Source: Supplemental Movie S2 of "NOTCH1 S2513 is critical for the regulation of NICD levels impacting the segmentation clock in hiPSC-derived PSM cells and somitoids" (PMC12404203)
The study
The authors edit human induced pluripotent stem cells so that serine 2513 of NOTCH1, in the PEST domain of its intracellular domain, becomes alanine (S2513A), a residue mutated in some T-cell leukaemia patients. They grow the cells into presomitic mesoderm and somitoids (3D models of somite formation) and compare them with matched wild-type cells.

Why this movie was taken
It shows an S2513A NOTCH1 somitoid before embedding in Matrigel; a companion movie shows wild type. Somitoids that had started to polarize were chosen. Grey is bright-field; the colour overlay is the intensity of HES7-ACHILLES, a YFP-variant reporter of the segmentation clock gene HES7 (blue/purple appears low, yellow/white high). Single panel. Z-stacks were taken every 10 min for 18 h, 78 to 96 h after differentiation began. Both lines also carry tags on FBXW7 and NOTCH1, not displayed here. Scale bar 250 µm.

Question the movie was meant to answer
How does the HES7 reporter signal behave over time and across the tissue in a mutant somitoid?

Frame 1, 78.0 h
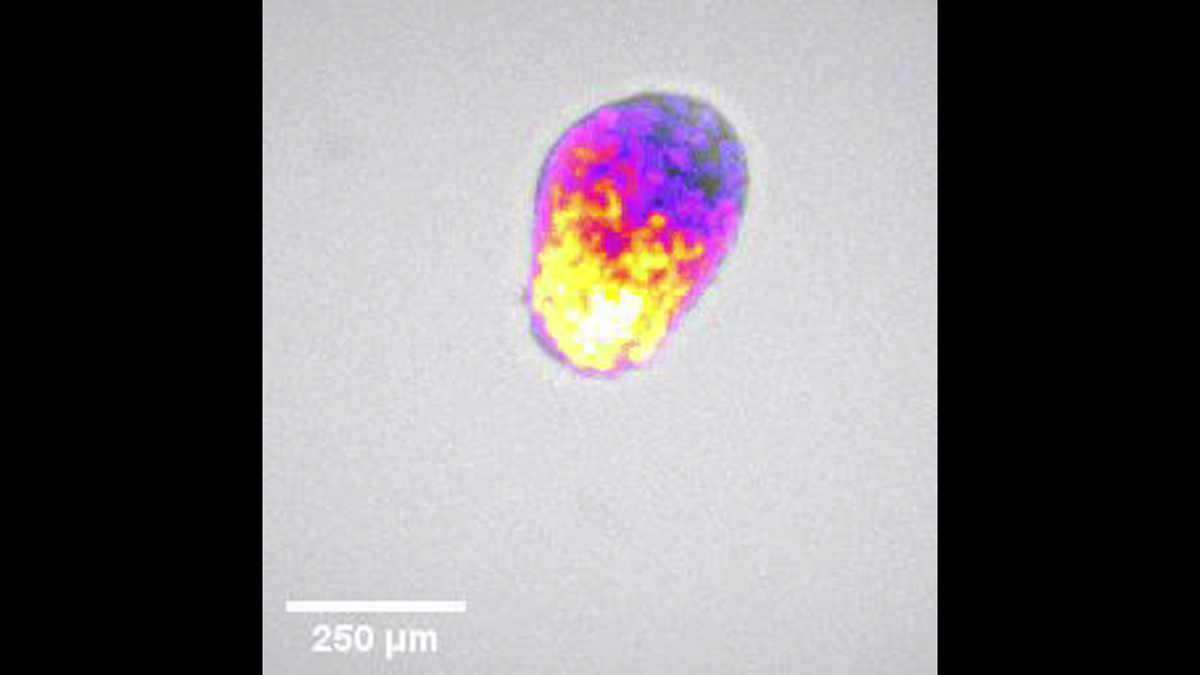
The somitoid is a ball of human presomitic mesoderm cells that has broken symmetry along one axis, about 400 µm long. From other work, each such cell runs a segmentation clock: HES7 protein represses its own gene after a delay, giving pulses about every 5 h in human cells. NOTCH signalling drives HES7 and couples neighbours, so that pulses sweep as waves from posterior to anterior and stop where cells mature into somites. Each pulse requires fast turnover of HES7 and of the NOTCH1 intracellular domain, whose PEST region, once phosphorylated, is recognised by the ubiquitin ligase FBXW7. Alanine at S2513 cannot be phosphorylated, so NICD should persist longer; the movie asks whether the clock still cycles, and in what pattern. Eighteen hours would cover three to four normal cycles.

The tissue is already polarized. HES7-ACHILLES is strongest in cells of the narrower end, presumably posterior, immature mesoderm, and falls to near background on the far side of the broader, presumably anterior end. The boundary is ragged, with weak cells among strong ones and reporter reaching further along one flank, so neighbours are not perfectly uniform. One time point cannot distinguish the peak of a pulse from steadily high expression; the test is whether the posterior cells switch HES7 off.

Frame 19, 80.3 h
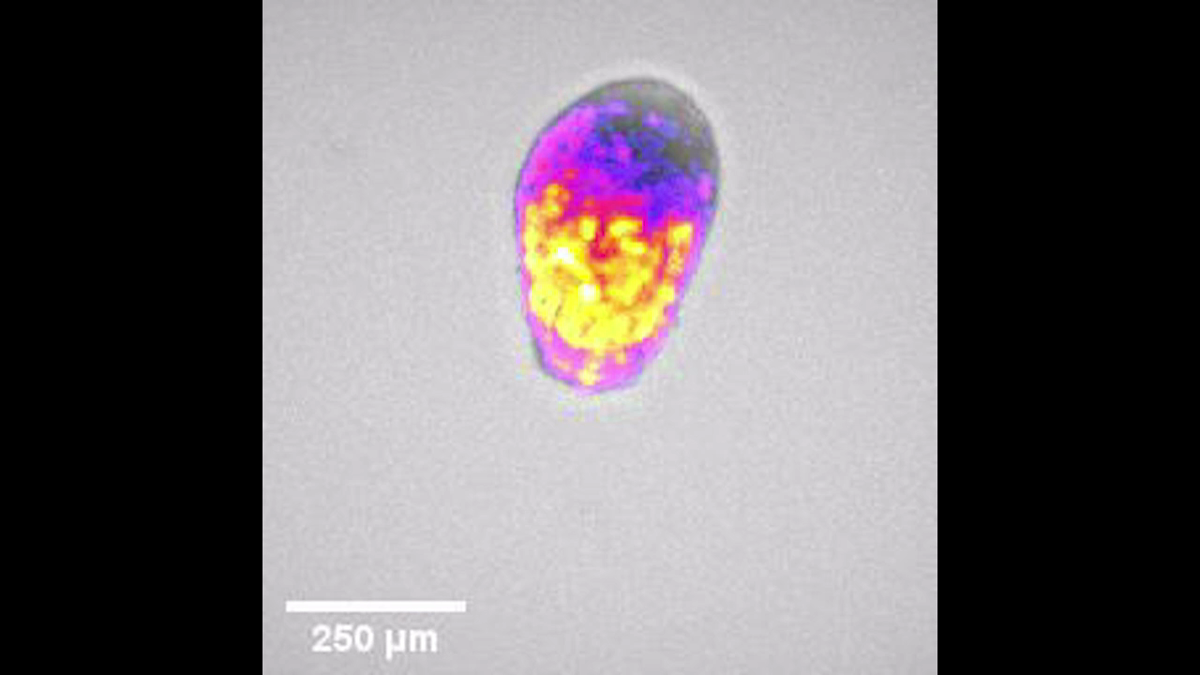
HES7-ACHILLES is now falling first in the posterior cells, so the mutant clock does seem able to leave its high state. The tip cells peaked near 79 h and have dimmed since about 79.2 h, leaving a weak zone roughly 50 µm deep at the narrow tip with a few strong cells in it. Probably accumulated HES7 is repressing its own gene while existing reporter is degraded, which would mean that longer-lived NICD does not simply hold HES7 on.

The middle cells did the opposite: those about 180 to 240 µm from the tip kept brightening and reached a maximum around 80 h, about 1 h after the tip. The strong cells now form a band whose anterior edge is straighter and lies some 40 µm further from the tip, part of which is tissue growth. Posterior cells leading and middle cells following is what a phase wave would produce, although a single pulse cannot prove it. Most cells at the anterior pole have lost their reporter, consistent with maturing cells leaving the clock; a patch along one flank still holds it.

The somitoid has also lengthened by about 25 µm, so weakly expressing cells moving into the tip could contribute. A renewed rise there would support oscillation.

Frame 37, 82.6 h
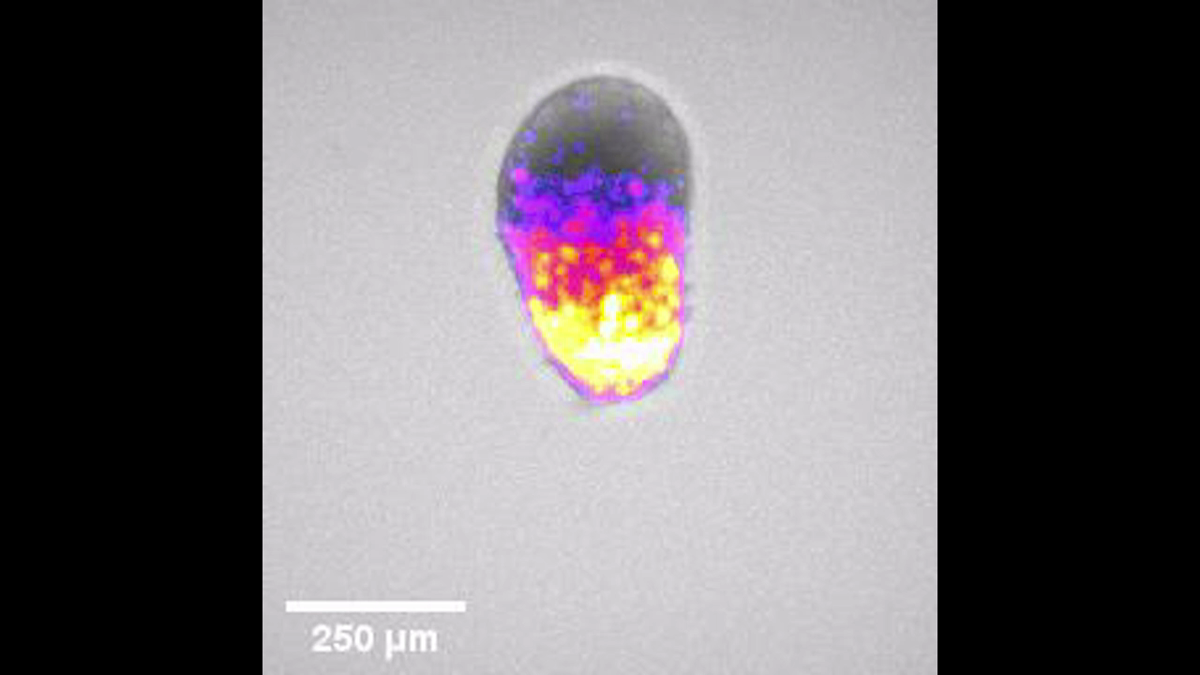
The posterior cells have switched HES7 back on, the renewed rise the last note was waiting for. The weak zone at the tip filled from about 80.8 h, and by 82.2 h its cells were the brightest in the somitoid. Cells of the middle band dimmed over the same hours, most of them now intermediate. A drift of bright cells into the tip cannot easily explain this, because the tip now exceeds the earlier band in brightness; new HES7 synthesis is more likely. High, low and high again means that S2513A does not stop the clock here. The tip's two maxima, near 79 and 82.2 h, are little more than 3 h apart, but one cycle with flat, bright peaks is too little to give a period.

Posterior cells reached their low first and middle cells about 2 h later, as in a phase wave, although maturation could also dim the middle. Scattered bright cells persist there, so neighbours shut off unevenly.

Reporter has also cleared from most cells of the anterior 140 µm or so, leaving a straighter edge across both flanks, probably as maturing cells leave the clock.

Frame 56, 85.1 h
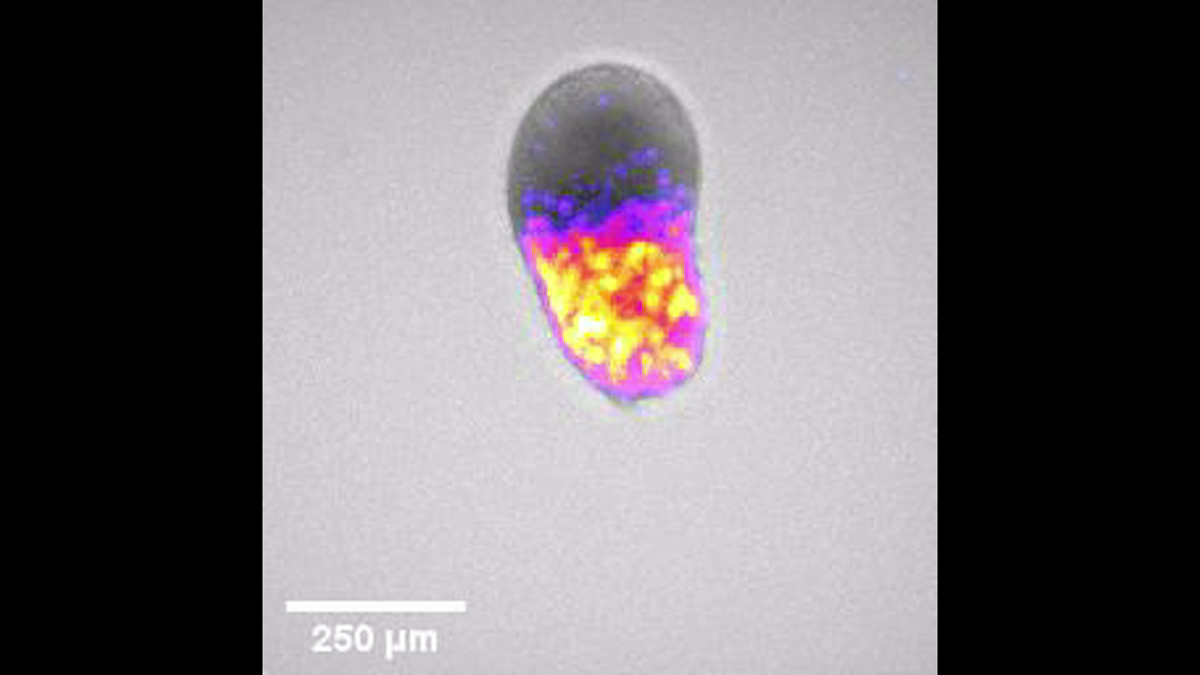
The second HES7 pulse is now spreading from the posterior cells into the middle of the tissue. Since 82.6 h the tip cells have slipped from their peak, with dim gaps opening among them and along one posterior flank, and they reach a second low near 85 h. Mid-tissue cells that were intermediate have brightened, so the front of strong HES7-ACHILLES expression lies roughly 70 µm further anterior. This renewed rise shows that the middle cells' earlier dimming was mainly a clock trough rather than maturation, and it strengthens the case for a phase wave in the mutant: the tip was brightest near 82.2 h, and the middle is only now nearing its high, about 3 h behind. Bright cells migrating forward could contribute.

Bright and dim cells now intermingle, so neighbours are not tightly in phase. Longer-lived NICD might loosen coupling, but only the wild type can show whether this is unusual.

The anterior low-reporter region has grown to about 175 µm while the bright wave approaches it, consistent with cells there having left the clock.

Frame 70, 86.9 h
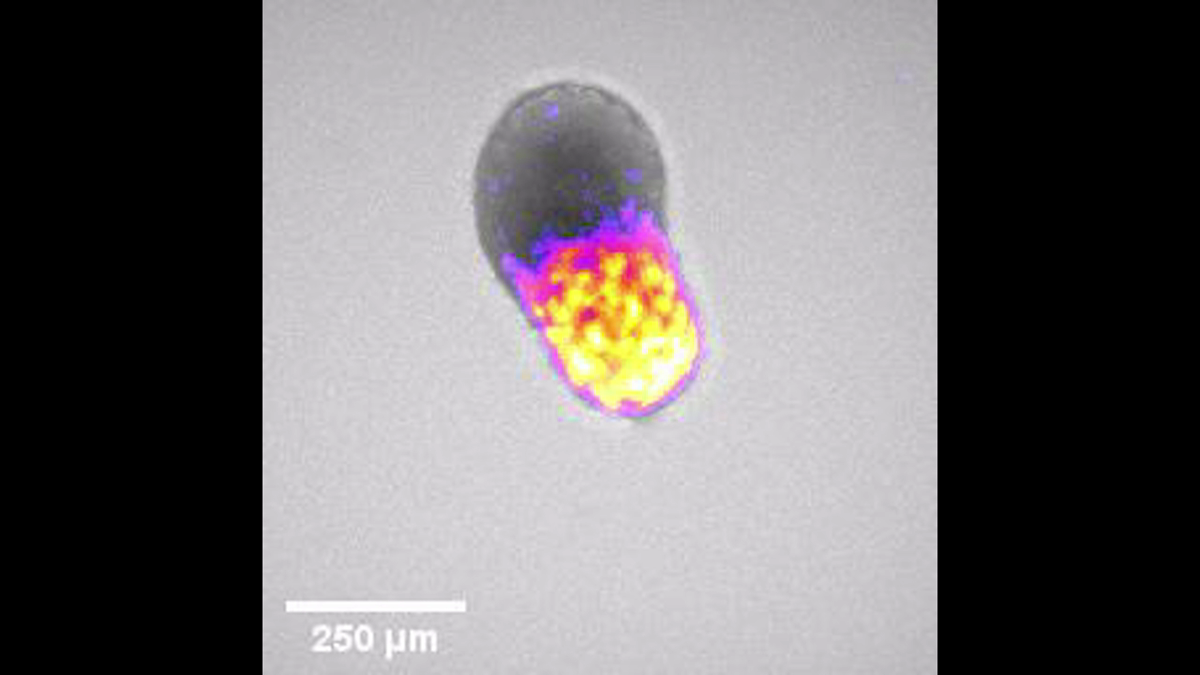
The posterior cells are raising HES7 a third time, so the mutant clock keeps cycling. The tip passed its low near 85.0 h, the gaps among its cells closed from about 85.7 h, and by 86.9 h HES7-ACHILLES is strongest there. That low came about 4 h after the one near 80.8 h and was about as deep when averaged over the outermost 50 to 60 µm, though patchier: one posterior flank went dim while bright cells stayed among dim ones. The feedback therefore still brings HES7 down, and unsynchronized neighbours may account for the patchiness. The overlay is near the top of its range, so peak heights are hidden.

The second pulse has stopped advancing. Middle cells reached their high near 86 h, about 6 h after their previous one, and are now beginning to dim, again a mosaic of bright and intermediate levels; the strong front remains about 240 µm from the tip. Meanwhile weak cells ahead of the front have mostly lost reporter, extending the anterior low region to roughly 200 µm. The wave probably halts where cells mature and lose clock competence.

A waist has sharpened near this boundary, so the two regions may differ in adhesion or tension, although overall length has changed little. No separate somite is visible.

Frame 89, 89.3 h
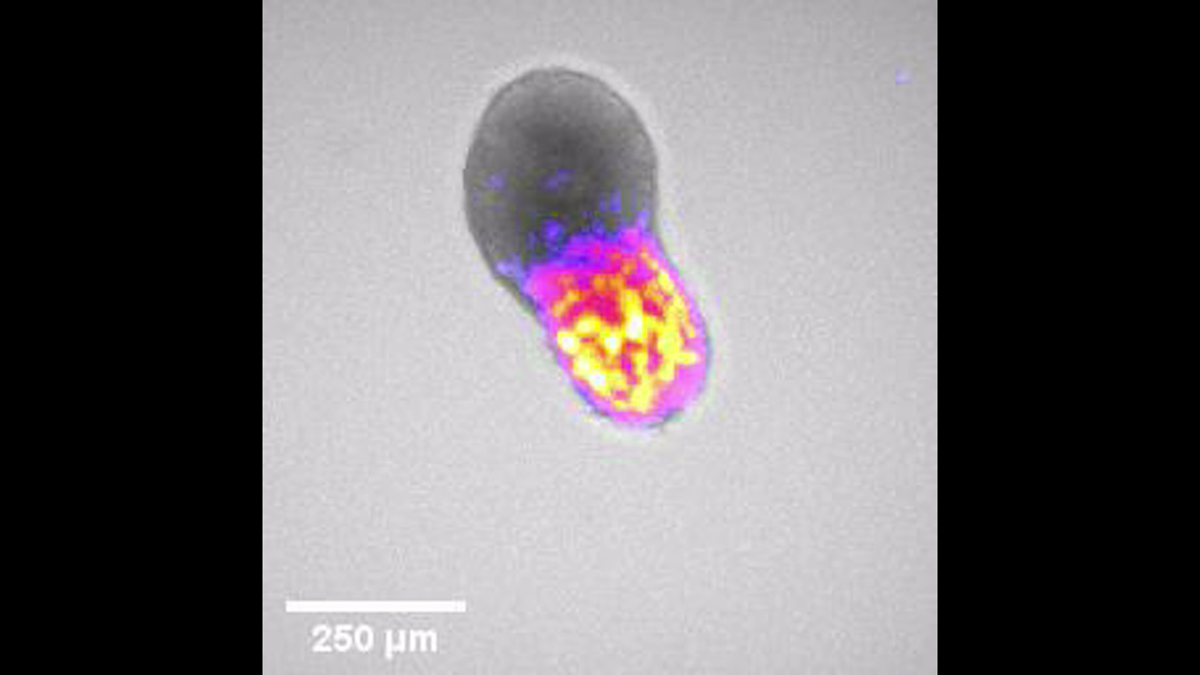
The third HES7 pulse has peaked and the posterior cells are switching it off again. HES7-ACHILLES was uniformly strong in the tip cells at about 87.6 to 88.0 h. From 88.5 h the extreme tip dimmed, and by 89.3 h the decline includes one posterior corner, with gaps among the remaining bright cells. Tip switch-offs near 79.2 h and now 88.5 h, with another dip near 85 h between them, fit two cycles averaging roughly 4.6 h, so feedback still works despite probably longer-lived NICD.

Cells behind the maturation boundary fell to intermediate levels while the tip peaked, as expected if they were in the second pulse's trough. Strong cells now lie mainly just anterior to the dimming tip. The third pulse has not yet clearly moved forward, and the intermingling suggests loose synchrony.

The somitoid has lengthened by about 40 µm and its waist has deepened, so elongation has probably resumed. The anterior domain remains almost reporter-free, supporting clock exit there.

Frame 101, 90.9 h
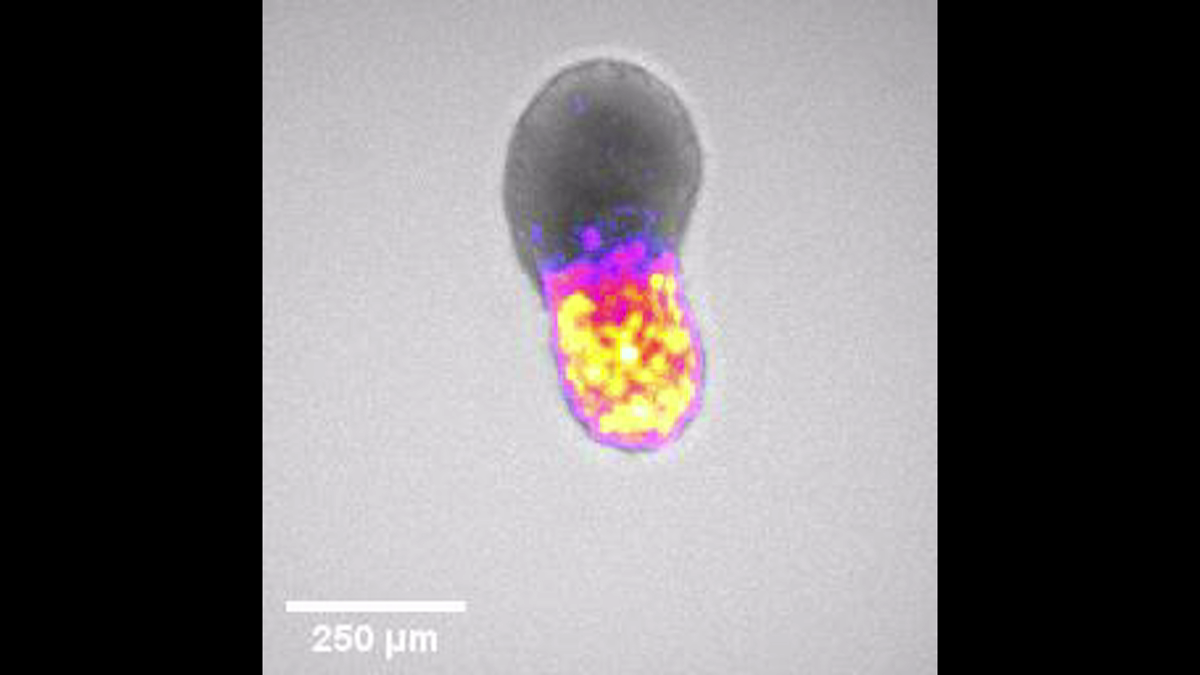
The posterior cells are raising HES7 again, probably beginning a fourth pulse. The dim corner and gaps left by the third pulse were deepest near 89.6 h and persisted until about 90.1 h, then HES7-ACHILLES refilled the tip, and by 90.9 h it is strong almost from side to side. Tip lows near 80.8, 85.0 and 89.6 h are 4.2 to 4.6 h apart, close to the 5 h or so of other human somitoids [PMC9050736]. The last low was as deep as the earlier ones, with fewer bright cells left in the tip than before, so nothing here suggests that persistent NICD is holding HES7 up.

The third pulse has also moved forward: cells nearer the maturation boundary have brightened since about 89 h, mainly along both flanks, while the core there stays intermediate. These cells were last at a maximum near 86 h and have not clearly peaked again 5 h later, so they may be cycling more slowly than the tip. Bright mid-tissue cells overlap the new rise, blurring the wave.

The somitoid has straightened and lengthened by about 25 µm. Its reporter-positive domain stays about 270 µm long while the silent anterior domain grows, suggesting that cells mature out of the clock about as fast as posterior tissue is replenished.

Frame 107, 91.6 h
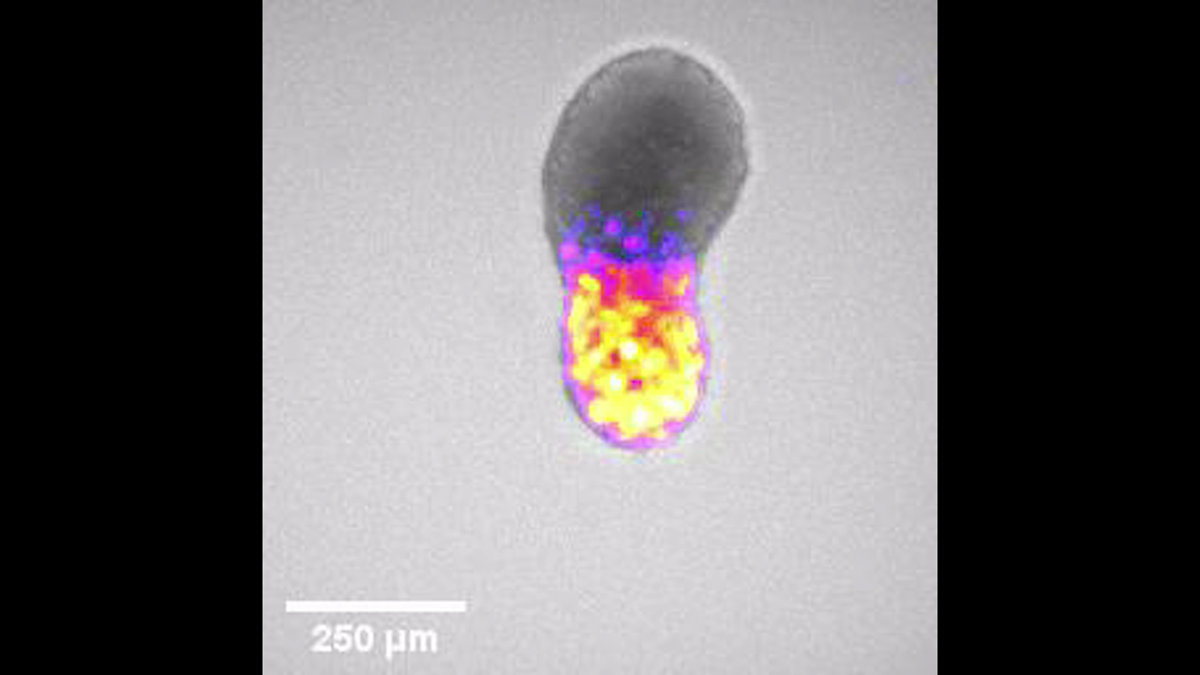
The posterior cells are carrying the fourth HES7 pulse on a high plateau. HES7-ACHILLES, already strong across the tip at 90.9 h, now forms an almost continuous bright cap, and several gaps in the tissue behind it have filled. No decline has begun, and the overlay is near its ceiling there, so the moment of the true peak is hidden.

Most of the clock-competent tissue is now high together, because the third pulse's bright mid-tissue cells merge with the new rise. Those middle cells, about 180 to 240 µm from the tip, are close to their maximum, more than 5 h after their last one near 86 h and nearly 4 h after the tip passed its third peak. The delay between tip and middle has therefore grown since the first pulses, which could reflect slower cycling as cells mature. No separate wave front can be followed, however, and loose synchrony could also blur it.

The core beside the maturation boundary stays mostly intermediate, and strong expression has made no consistent advance past it. A few weakly expressing cells lie just anterior; they vary from moment to moment and probably are late leavers of the clock or cells mixing across the boundary. Length is nearly unchanged.

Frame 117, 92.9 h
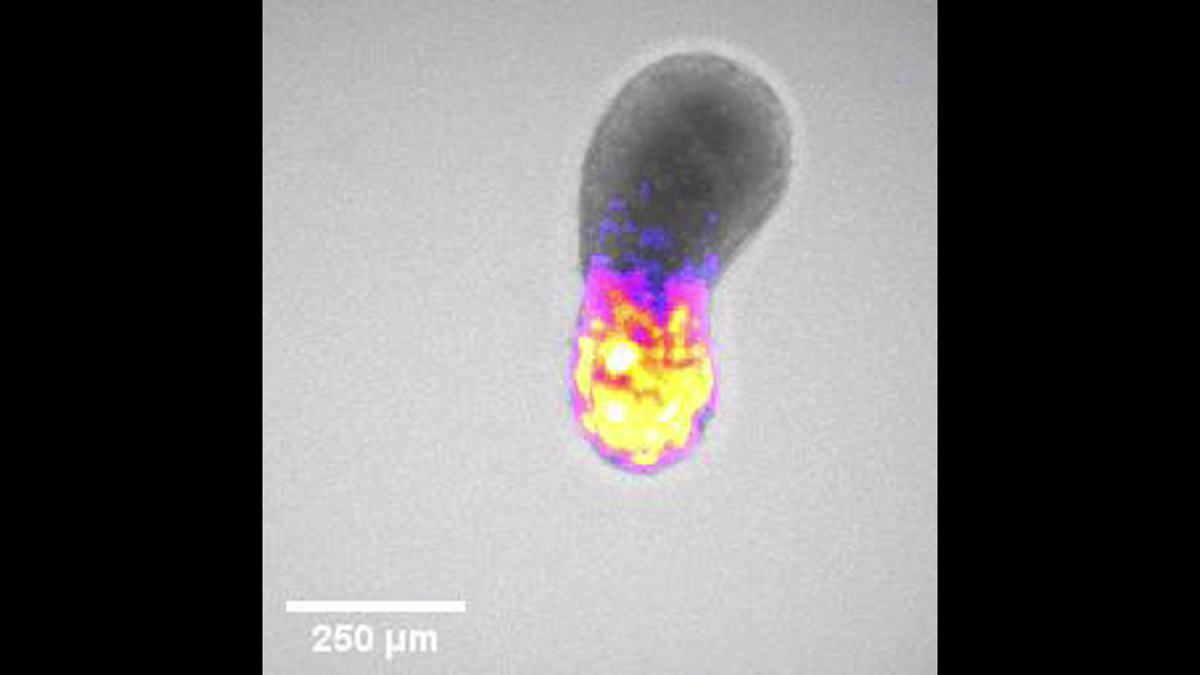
The third HES7 pulse is now dying out beside the maturation boundary while the posterior cells hold the fourth pulse high. The tip stays an almost continuous cap of strong HES7-ACHILLES with no switch-off yet. The fourth peak therefore probably falls at or after 92.5 h, about 5 h after the third, although the overlay's ceiling makes its timing uncertain.

Cells of the middle reached their own maximum near 92.1 h, about 6 h after the previous one, and cells near the boundary have lost reporter since about 92.3 h. By 92.9 h a low wedge cuts into the core, where the reporter edge has pulled back roughly 20 to 30 µm toward the tip; the flanks have not retreated. These cells are either in the trough before the fourth pulse arrives or leaving the clock; renewed brightening there would favour the trough. The separation of high tip from falling anterior cells again suggests a posterior phase lead.

Scattered weak cells persist further anterior, so clock exit is uneven. The somitoid has lengthened by about 30 µm, so elongation continues.

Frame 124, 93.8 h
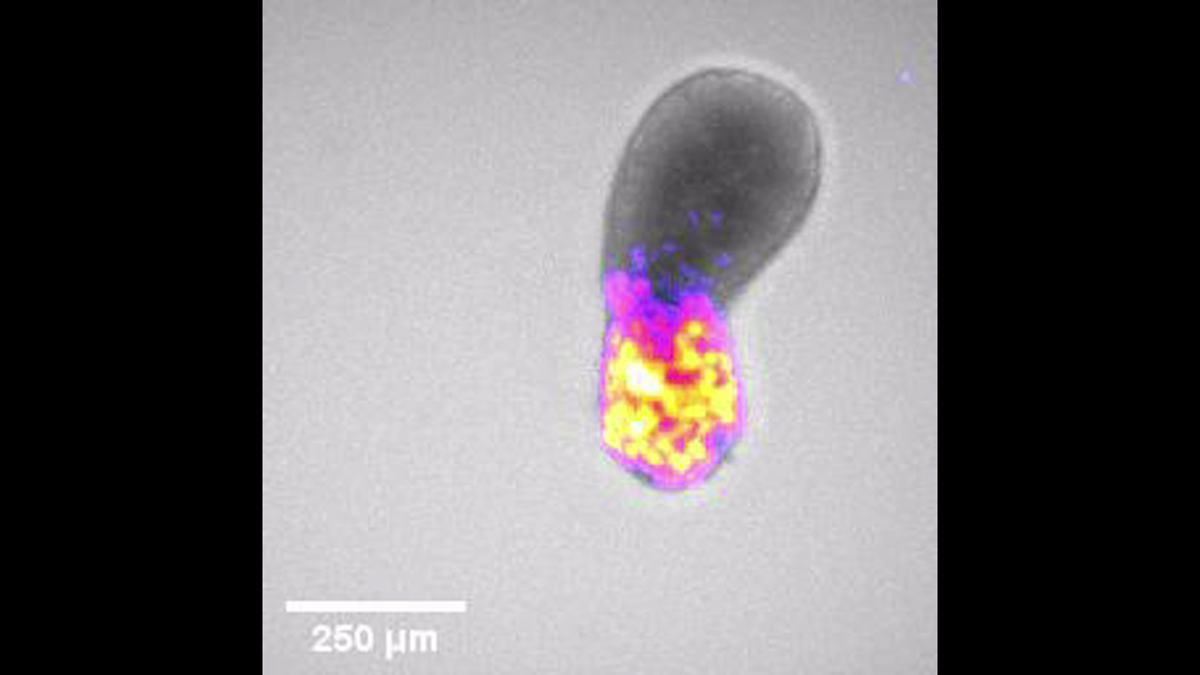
The posterior cells are switching HES7 off, ending the fourth pulse. Their cap of strong HES7-ACHILLES held until about 93.3 h; gaps have since opened among the tip cells, and the outermost tip, now about 30 µm deep, fell to weaker levels. This puts the peak near 93 h. Tip switch-offs near 88.5 h and now about 93.5 h are roughly 5 h apart, so the mutant tip still represses HES7 once per human-length cycle. The decline is already substantial, about half the depth of earlier tip lows, and many bright cells remain between the dim ones, again suggesting loose synchrony.

The fourth pulse has not yet reached the maturation boundary. Core cells there stay low, with a nearly reporter-free notch by 93.8 h, while cells along both flanks keep intermediate levels. Without renewed brightening, trough and clock exit remain unresolved, though the notch makes exit in the core somewhat more likely. Overall length is unchanged, so elongation has paused.

